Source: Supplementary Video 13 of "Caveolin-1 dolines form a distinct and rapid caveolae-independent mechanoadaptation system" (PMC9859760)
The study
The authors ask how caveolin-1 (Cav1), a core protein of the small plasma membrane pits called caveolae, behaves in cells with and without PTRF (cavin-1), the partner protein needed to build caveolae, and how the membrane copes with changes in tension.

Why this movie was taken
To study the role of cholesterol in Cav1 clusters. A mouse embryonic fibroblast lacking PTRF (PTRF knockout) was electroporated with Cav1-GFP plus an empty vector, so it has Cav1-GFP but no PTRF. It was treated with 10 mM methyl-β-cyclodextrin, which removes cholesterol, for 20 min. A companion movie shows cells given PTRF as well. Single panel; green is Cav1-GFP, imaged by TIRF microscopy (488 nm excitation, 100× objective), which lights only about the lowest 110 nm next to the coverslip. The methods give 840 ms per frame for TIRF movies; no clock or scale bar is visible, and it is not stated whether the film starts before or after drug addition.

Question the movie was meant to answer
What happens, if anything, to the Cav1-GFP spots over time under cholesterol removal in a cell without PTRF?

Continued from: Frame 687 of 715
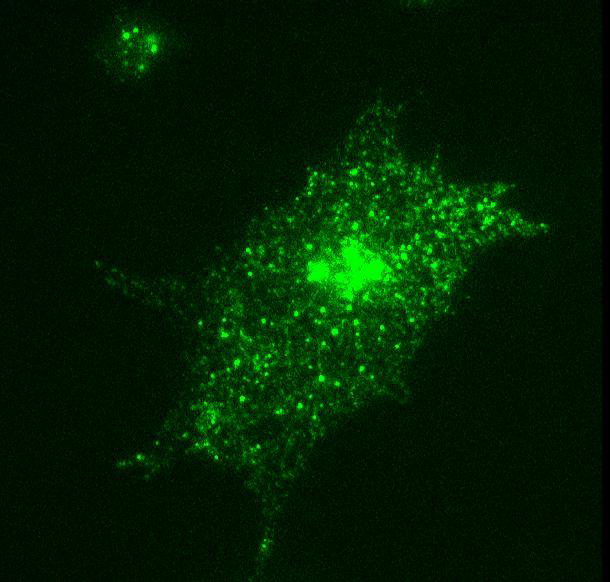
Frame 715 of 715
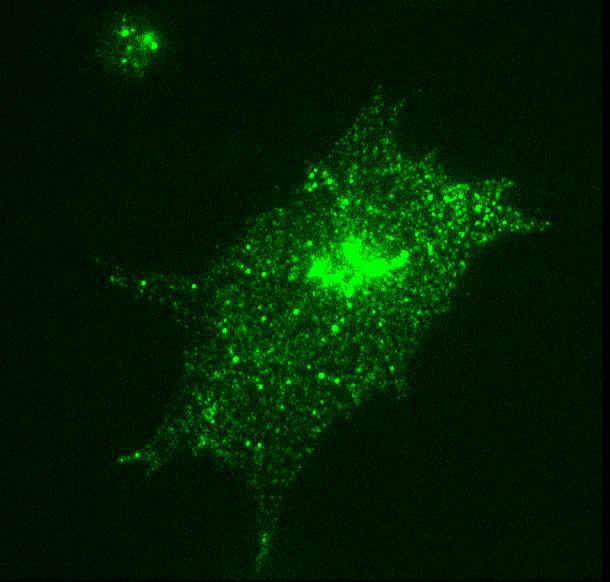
Cav1 ends the movie still clustered, with fine puncta slightly more numerous than 23 s earlier and bright ones about as many. Overall signal has not fallen, so bleaching is not hiding a loss. The body that flared near the base of the lower extension thins into puncta, while both long-held round bodies below the perinuclear mass stay in place and bright to the end, each for over 75 s, so opening of large assemblies remains selective.

Traffic continues. A compact spot appears beside the mass by about 12 s, facing the dense protrusion, and by the end the mass reaches it as a continuous arm, probably an endosome joining Golgi or endosomal membrane, or a tubule extending. A loose group of bright spots also gathers at the upper cell edge in the last 4–8 s, where bodies had opened earlier; they are probably arriving carriers.

Over roughly 10 min, then, large Cav1 bodies repeatedly gave way to small clusters, but general dissolution was never evident: distinct puncta rose from about 390 to 575, and the signal between them also rose by some 70%. Delivery of Cav1 to the basal membrane would explain both, though closer cell contact could too. Cav1's own contacts, or residual cholesterol, probably hold the scaffolds together.

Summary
Cav1 scaffolds normally need PTRF to form stable caveolae. Without it, Cav1 in this fibroblast still gathers into small clusters and larger bodies, and moves between these forms. In PTRF-null fibroblasts, Cav1 diffuses about three times faster than when PTRF is restored (PMC3979662). Times assume 840 ms per frame, so the film spans about 10 min. At about 80 s a body at the upper cell edge brightens and opens into puncta. At about 138 s one near the base of the dense protrusion, still for some 40 s, opens within 2 s; another at the opposite edge follows at about 155 s. Similar events recur to about 573 s. At several sites the signal rises by half to threefold as the body opens. Meanwhile new large bodies arrive, and two persist for over 75 s. Tubules and strings of spots near the perinuclear mass suggest microtubule traffic, clearest at about 490–510 s. Fine clusters remain throughout and become more numerous, while the signal between them also rises.

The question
Large Cav1-GFP spots repeatedly wait, brighten and open into smaller puncta within seconds, while small clusters persist and new large spots arrive. The movie therefore answers partly: it shows what happens, but not that cholesterol loss causes it. Openings are shown by frames 91–157, 157–197, 235–315, 315–343, 343–383, 423–467, 547–579 and 645–687. Comparing frames 1 and 715 shows that general dissolution into haze did not occur: distinct puncta rise from about 390 to 575. The companion movies help a little. A treated cell given PTRF shows some similar openings, so they do not require PTRF to be absent. No clear ones were found in the untreated cells, but those are dimmer, with few spots, so this is weak evidence for a drug effect. Drug timing and residual cholesterol are unknown, and one brief blur is a focus shift.

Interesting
First, several bodies gain signal as they open (frames 157–197, 235–315, 315–343, 423–447). A flat aggregate merely loosening should not, so either a carrier fuses with the membrane or a deep Cav1-lined pit flattens. I am fairly sure of the sequence, unsure of the mechanism. Polarised TIRF would report curvature, and a pH-sensitive vesicle marker would report fusion, with and without drug.

Second, bodies recur at one upper-edge site (frames 91–157, 235–315, 687–715); those of frames 467–503 lie at a different place along that edge. The site could be a preferred docking or adhesion zone, but chance is possible; confidence is moderate. Mapping many events against paxillin and exocyst markers would test this.

Third, the perinuclear mass divides into lobes, rejoins and extends tubules, and it ends with an arm facing the dense protrusion (frames 423–611, 715). Untreated companion cells also show tubules and streaks around their central compartment, so cholesterol loss is not needed for tubulation, though it might alter its rate. The shape changes are fairly certain; identity and cause are not. Golgi and endosome markers, nocodazole and cholesterol add-back would separate these.

